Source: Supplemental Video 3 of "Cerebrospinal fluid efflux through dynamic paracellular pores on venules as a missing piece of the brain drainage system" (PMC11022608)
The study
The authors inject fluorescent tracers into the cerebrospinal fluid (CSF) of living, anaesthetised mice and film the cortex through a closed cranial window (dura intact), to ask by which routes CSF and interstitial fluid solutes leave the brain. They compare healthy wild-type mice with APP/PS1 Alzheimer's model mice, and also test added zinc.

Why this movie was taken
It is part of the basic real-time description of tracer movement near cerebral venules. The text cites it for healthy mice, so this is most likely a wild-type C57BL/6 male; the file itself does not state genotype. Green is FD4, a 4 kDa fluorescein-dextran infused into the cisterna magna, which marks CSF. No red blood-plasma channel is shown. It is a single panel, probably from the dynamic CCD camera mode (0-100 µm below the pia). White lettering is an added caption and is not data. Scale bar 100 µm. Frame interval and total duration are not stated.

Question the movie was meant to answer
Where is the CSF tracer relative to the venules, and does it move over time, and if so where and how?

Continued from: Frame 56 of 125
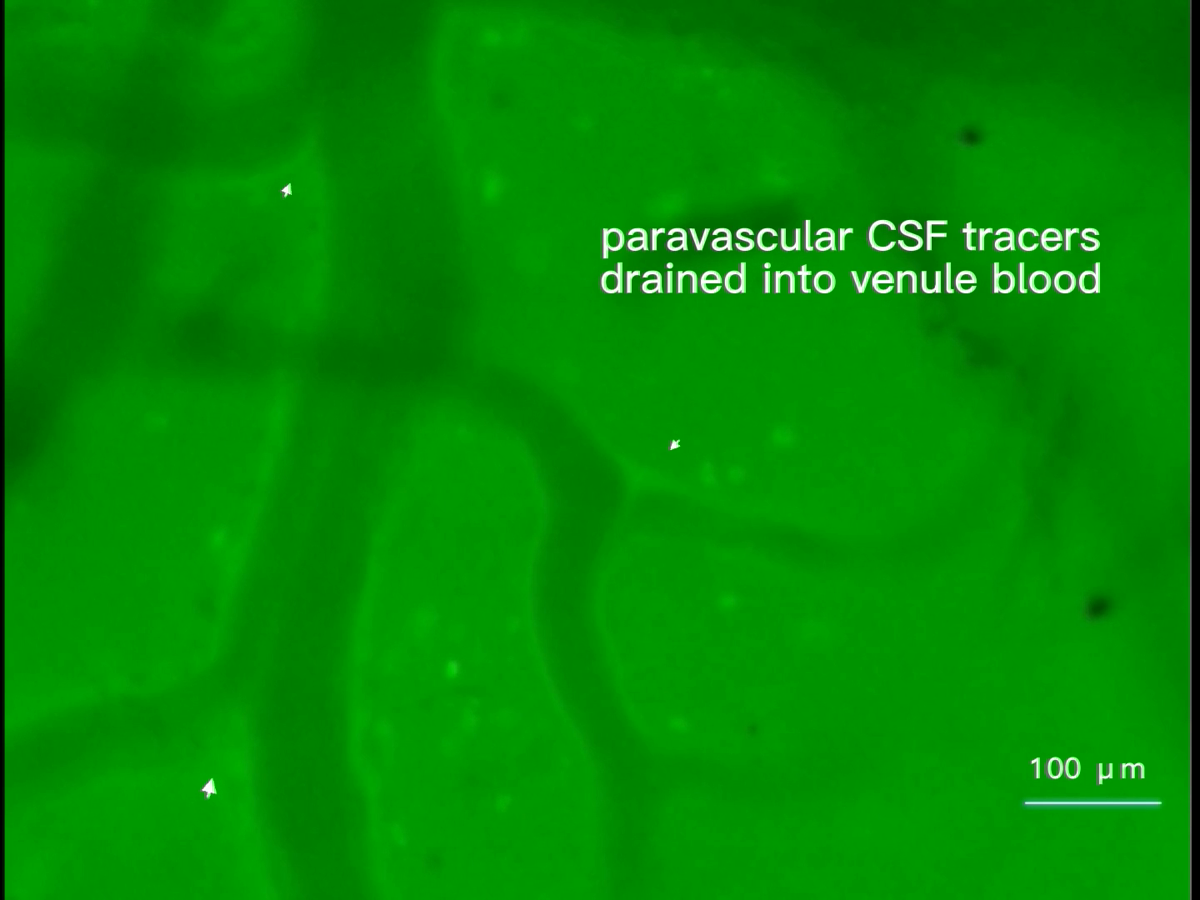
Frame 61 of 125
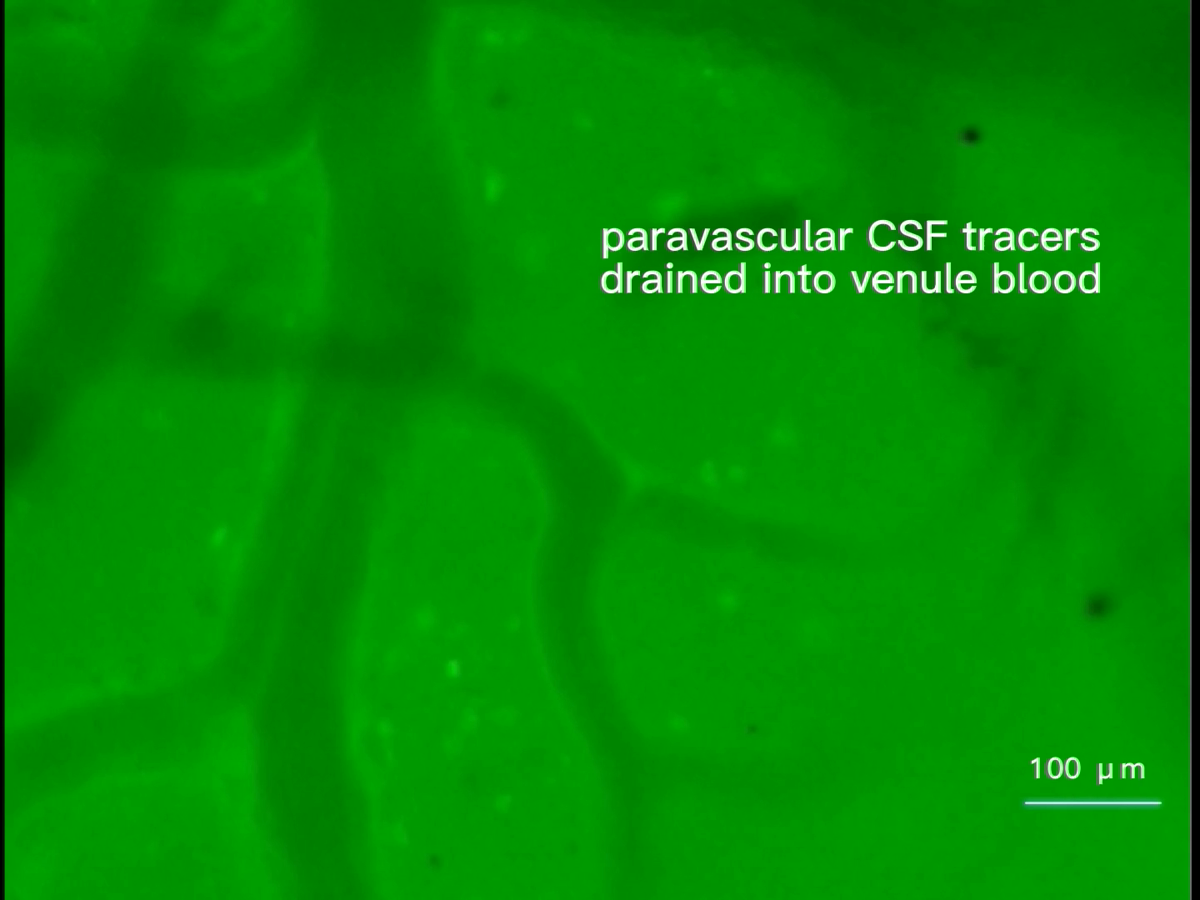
The small venule still carries a continuous column, but its upstream part is paling. Blood near the curved branch stays dark while the bend upstream loses contrast over successive exposures. This fits fewer red cells arriving from the capillaries, with the nearer stretch still full. The whole field also brightens by nearly 1% in the latest exposure, probably through a small change in blood volume or tissue height, so slight paling should not be over-read. The FD4 wedge at the venule's mouth persists without a clear stream beyond it.

The trunk shows its pale inner line more clearly than before, running from the corner where the side tributary joins up along the trunk. It marks the boundary between the tributary's lighter stream and the trunk's darker one, and was already faintly present in earlier frames. It could be plasma carrying FD4 picked up at the confluence, as the authors propose, or a red-cell-poor layer between two streams that lets background fluorescence through. Nearby bright cells are no sharper, so focus does not explain it. It is suggestive of entry, but not proof.

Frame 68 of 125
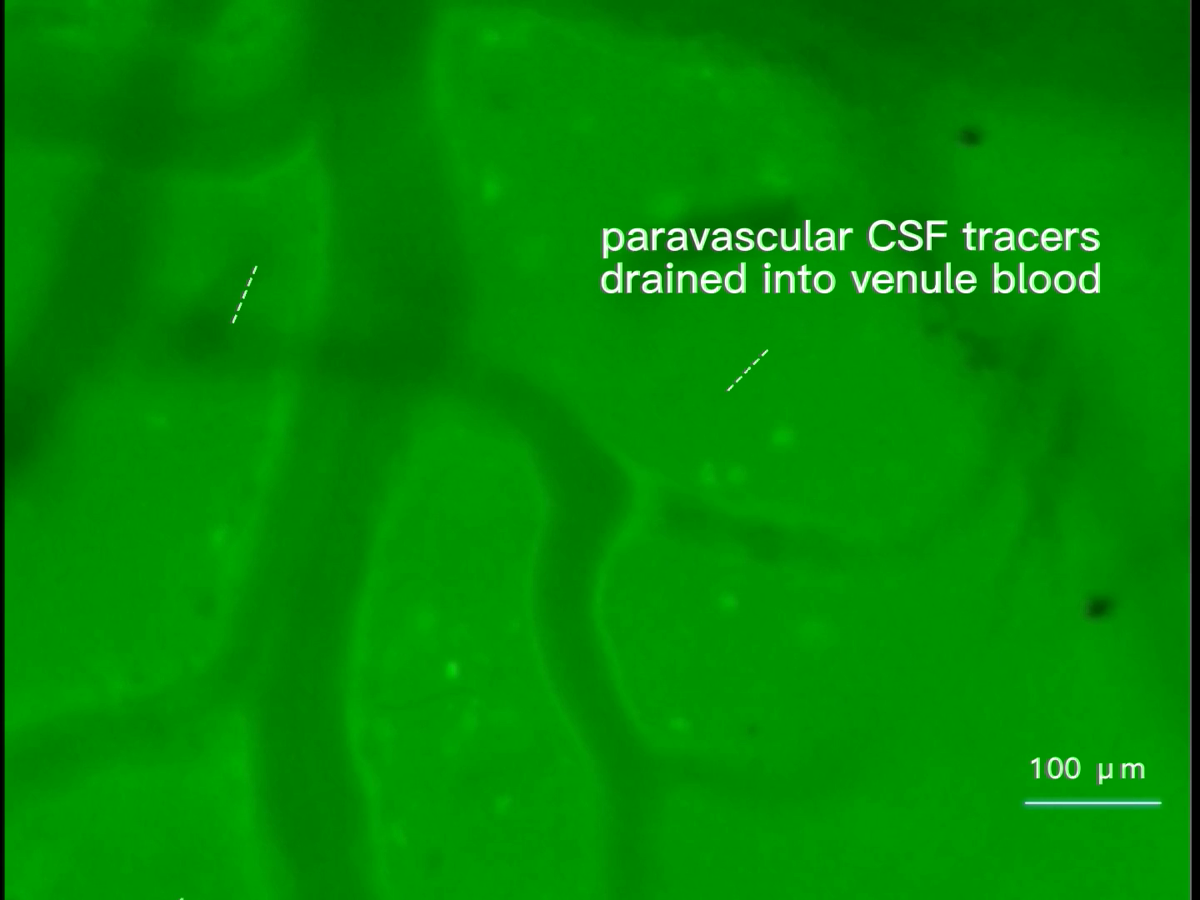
The small venule stalls again, and this time its clumps can be followed as they creep on. Between the two exposures at frames 65 and 68 the same three clumps shift about 10 µm toward the curved branch. This is direct evidence that blood here moves into the curved branch, and slowly at this moment. When the clumps first appear, dark blood in the curved branch bulges toward the mouth and FD4 fluorescence brighter than tissue fills the gap; both recede as the clumps advance.

As the gap shortens, a bright line appears from the mouth along that side of the curved branch, more than 100 µm long and reaching the next junction. It was absent one exposure earlier. The opposite wall's rim and nearby bright cells hardly change, so better focus is unlikely. The bright fluid in the mouth has probably been pushed into the curved branch, where it hugs the wall as a side-by-side stream. It could be plasma carrying FD4, or a cell-free layer uncovering tracer outside the wall, and how any tracer got into it is not seen. The trunk's pale line is less distinct here.

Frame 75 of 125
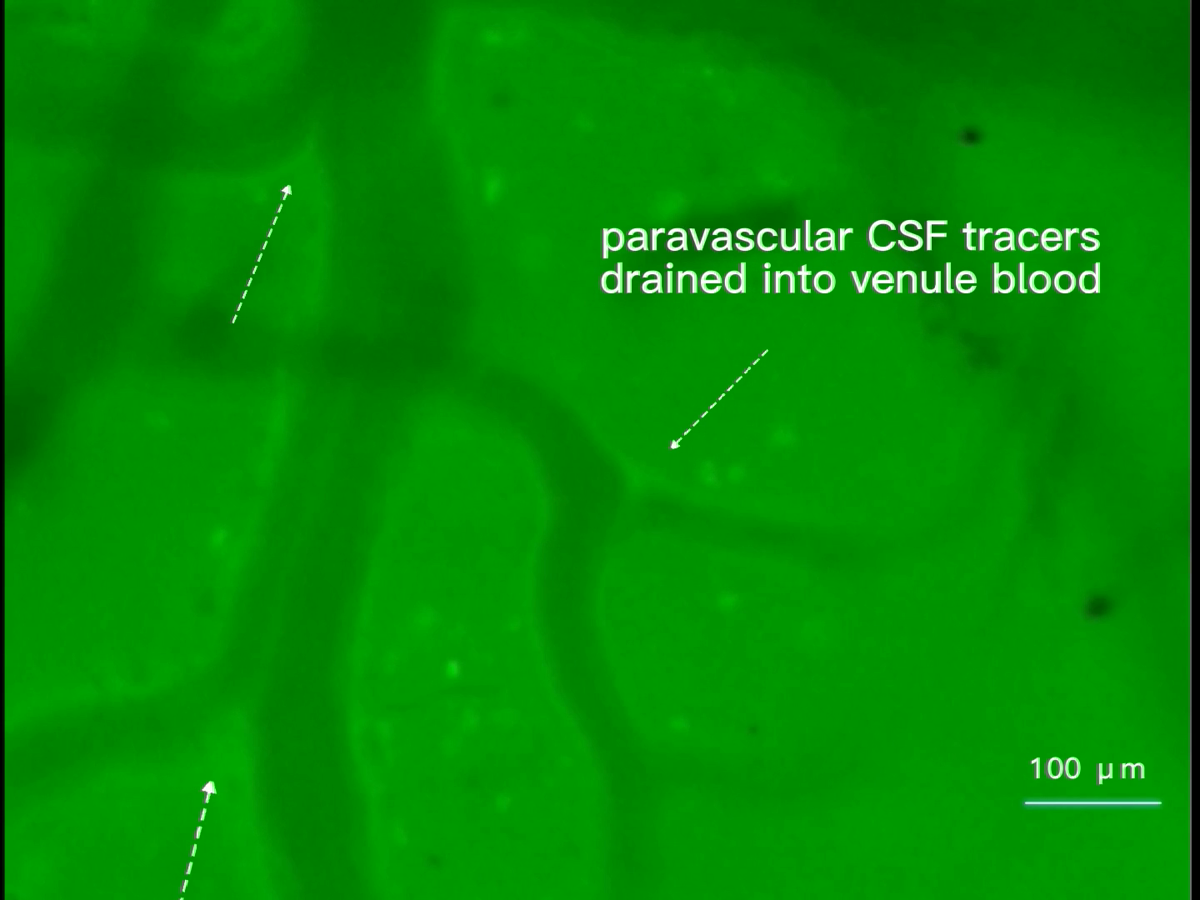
The small venule returns to steady flow. Its clumps give way in one exposure to a smooth, dark lumen reaching from the far bend to the curved branch; their apparent stillness before that is one camera exposure repeated. Red cells are probably moving fast enough again to blur into a column. The bend is slightly paler in the latest exposure while blood in the middle of the venule is darker, so red-cell content still varies along the column.

As blood fills the mouth, the bright gap narrows to a small wedge, and the bright line along that side of the curved branch fades. The opposite wall's rim keeps its brightness and nearby bright cells stay sharp, so the line disappears because of what fills the lumen, not because focus changed. It therefore behaves like a short pulse of cell-free or FD4-bearing fluid passing downstream, with red cells then covering the same wall. Faint lengthwise bands remain visible in the trunk, fitting side-by-side streams, but no tracer is seen crossing into them.

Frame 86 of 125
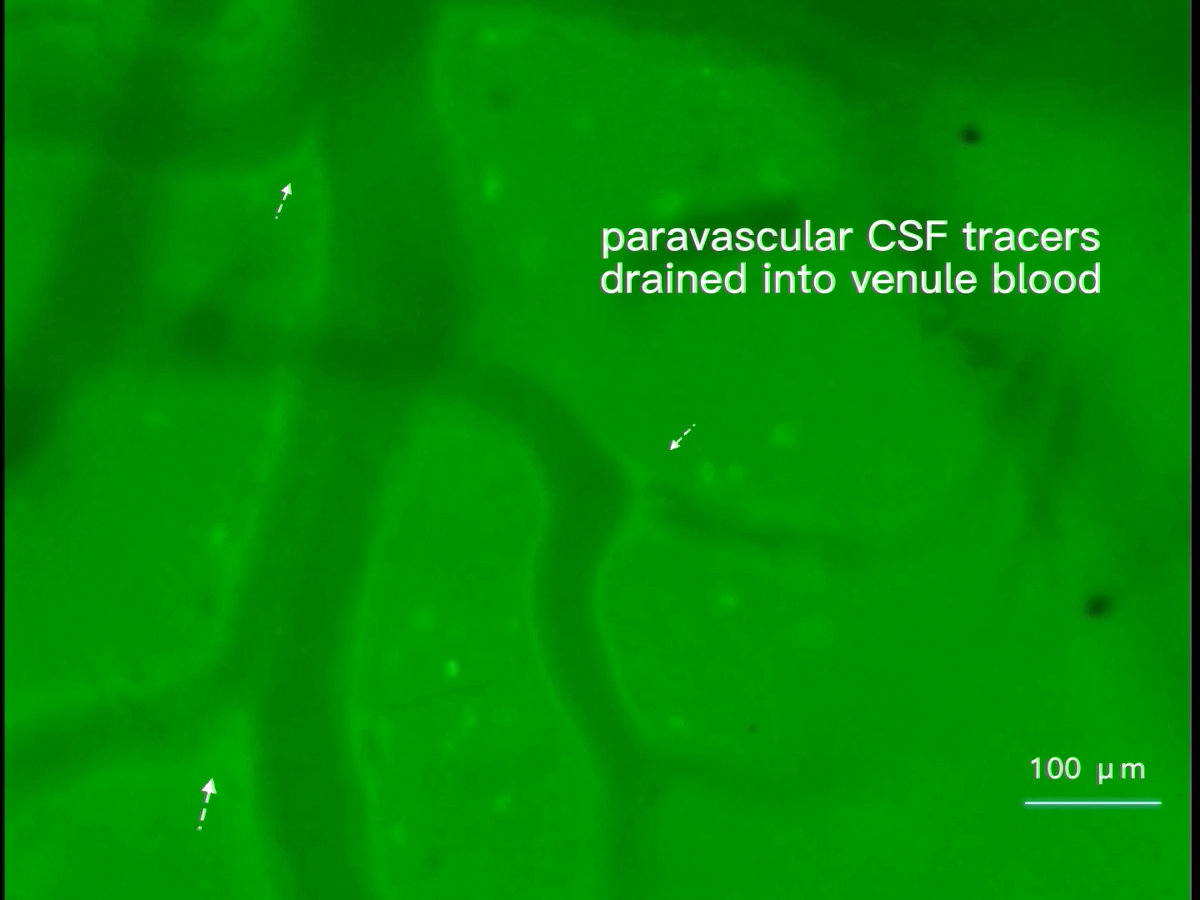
The small venule stalls and starts to move again. Its column is continuous until frame 82, then appears as clumps at frame 83, with the lumen overall as dark as before or slightly darker. Red cells have therefore slowed rather than gone. By frame 86 the clumps have moved about 12 µm toward the curved branch and are merging into an uneven column that still stops short of it.

At frame 83 the curved branch's dark blood bulges toward the mouth, and FD4 fluorescence brighter than tissue fills about 25 µm of the venule's end. At frame 86 the bulge has shrunk and a bright line runs along the mouth's side of the curved branch to the next junction, while the opposite wall keeps the rim it had before. The order matters: the bright fluid sits in the mouth first, then the line appears downstream as the clumps advance. That is what a displaced plug of plasma would do, whether it carries FD4 or only lacks red cells and so uncovers tracer at the wall. No tracer is seen crossing a wall.

The stall follows the last by the usual five camera exposures, with a different clump pattern.

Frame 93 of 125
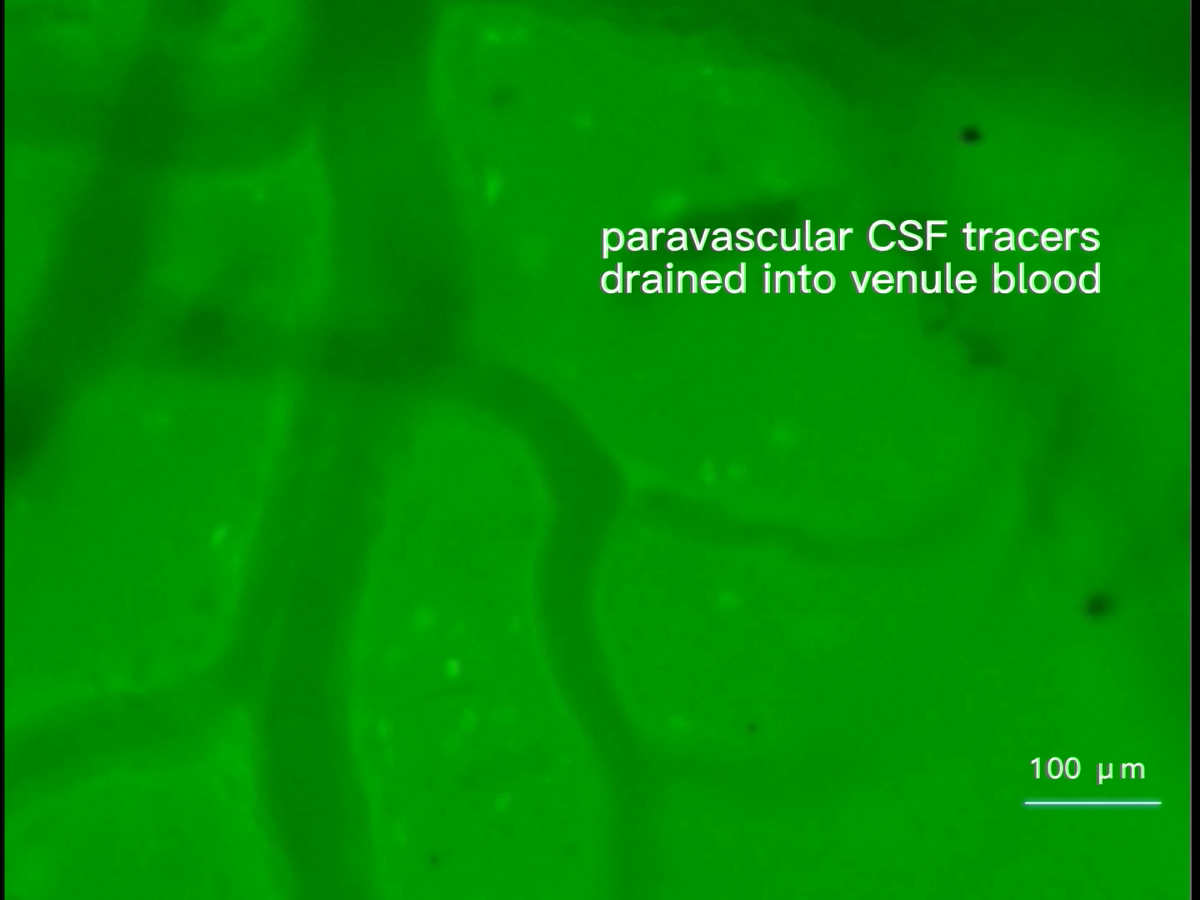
The small venule regains its full flow. The column reaches the mouth at frame 90, and its darker patches appear to have moved some 20 µm further toward the curved branch, though that match is weaker. By frame 93 a thin dark column runs continuously from the far bend to the junction. Red cells are probably travelling fast enough again to blur together, and supply from upstream has kept up.

As inflow returns, the bulge of dark blood in the curved branch recedes and the FD4-filled gap narrows to a small wedge at the junction's corner. The bright line along the mouth's side of the curved branch fades at the same time, while the opposite wall's rim persists. The line therefore lasts only about one camera exposure after the mouth begins to close, which fits a small volume of bright or cell-free fluid passing downstream. Whether that fluid gained its FD4 from the paravascular space is not shown.

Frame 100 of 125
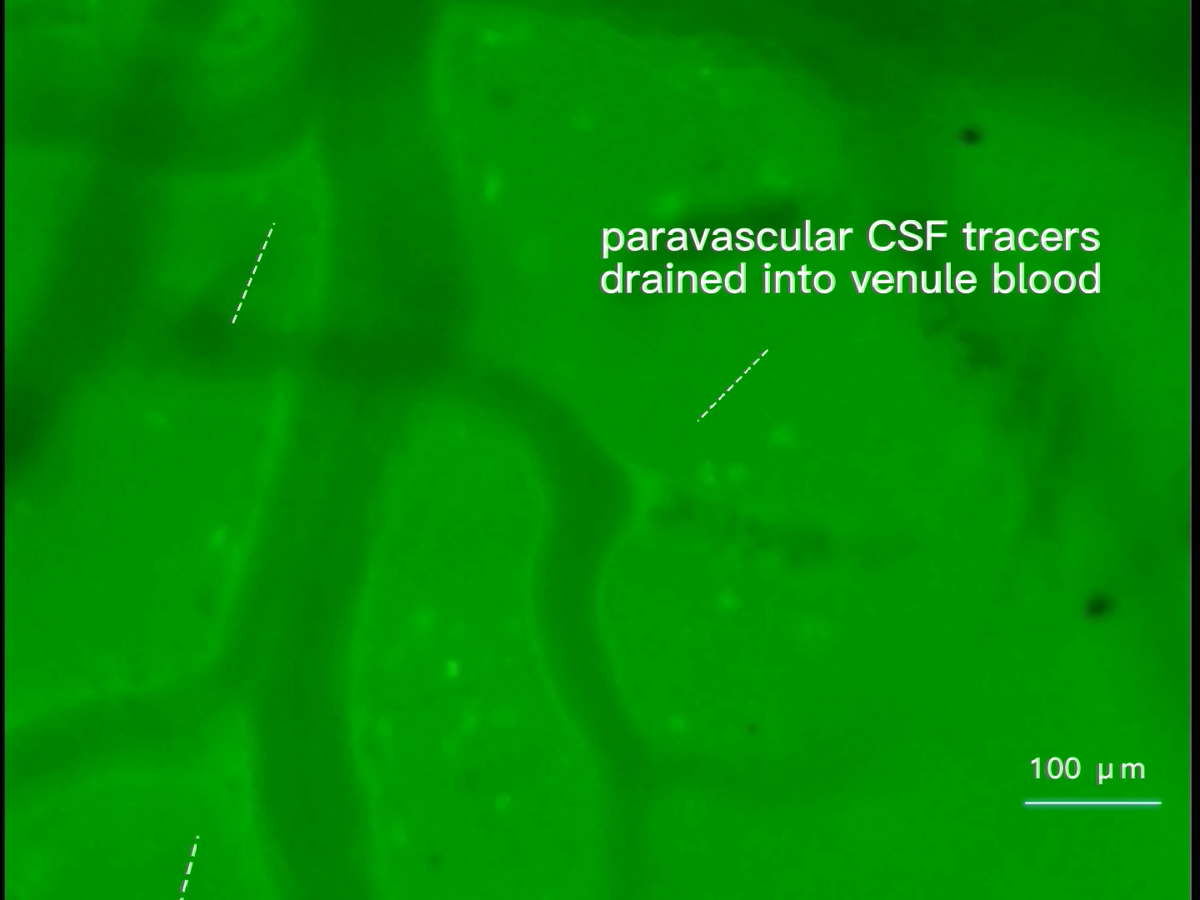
The small venule's flow stalls again. The column reaches the far bend at first; by frame 97 the farthest part has paled while the rest stays dark, so fewer red cells were probably arriving from upstream. In the next exposure the blood sits in clumps set back from the mouth. The lumen overall is no paler, so the cells have slowed or stopped rather than drained away. Patchy dark structures beyond the bend also look different, but nearby bright cells are only slightly sharper, so focus cannot account for the clumps.

As inflow drops, the curved branch's dark blood bulges toward the mouth, and the FD4 wedge there widens to span a gap of about 15 µm, brighter than tissue. That is a shorter gap than in the last stall. The curved branch's mouth-side wall shows at most a faint bright edge, and no clear stream runs downstream in this exposure. The gap may hold tracer-bearing plasma or expose paravascular tracer beside the wall. The stall comes five camera exposures after the last, again with a new arrangement of clumps.

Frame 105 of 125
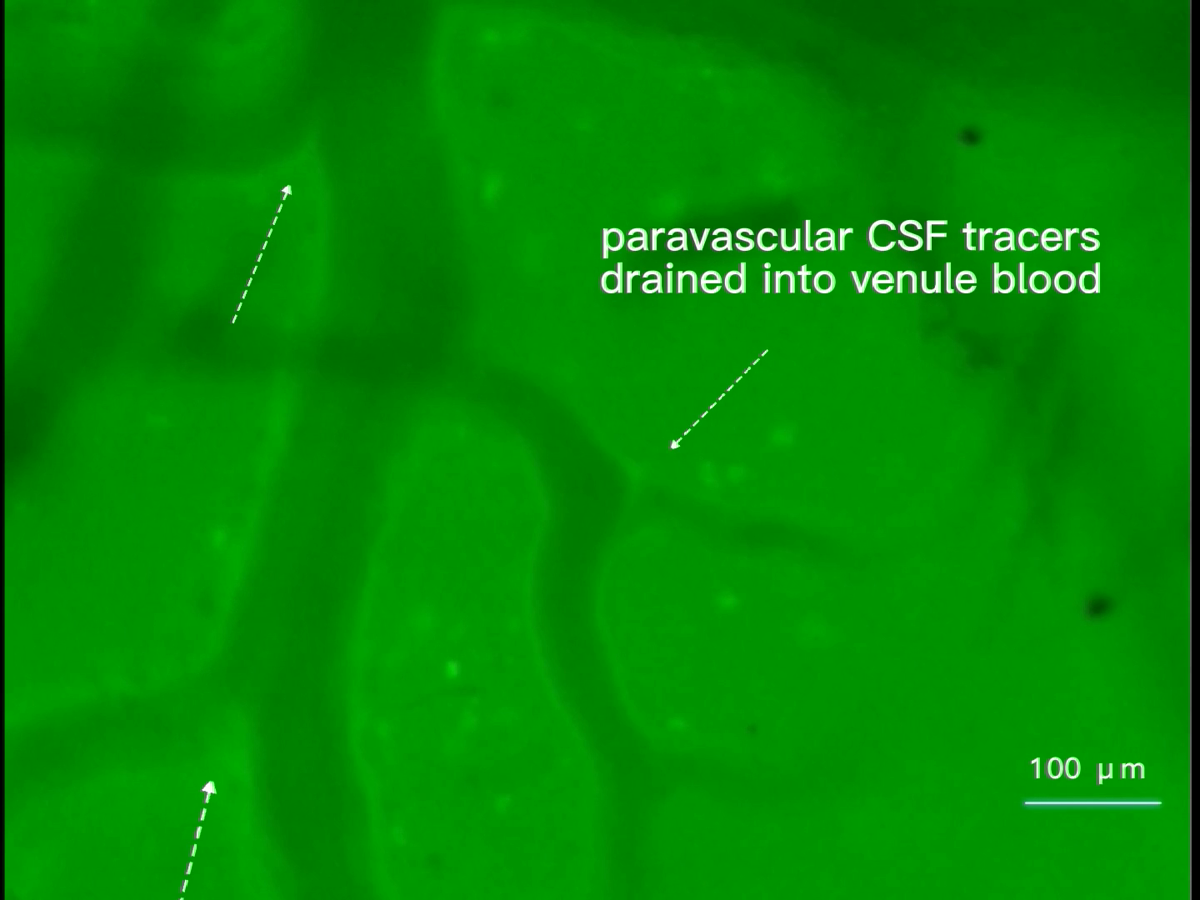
The small venule starts to flow again, but only its downstream part looks full. The clumps at frame 103 are still the single exposure taken at frame 100; the next exposure, at frame 104, shows a smooth dark lumen from the curved branch to about the venule's middle. Its darkest patch lies nearer the junction than the darkest clump did, by very roughly 20 µm or more, which fits blood moving into the curved branch. The far bend stays pale, so few red cells are arriving from upstream at this moment.

The curved branch's bulge of dark blood recedes as inflow resumes, and the FD4-filled gap at the mouth narrows to a small wedge. Only a faint bright edge is visible along the mouth's side of the curved branch, chiefly near the next junction, much weaker than when larger gaps closed. A smaller gap would leave less cell-free or tracer-bearing fluid to pass downstream. FD4 still edges the larger venules, and no tracer is seen crossing a wall.

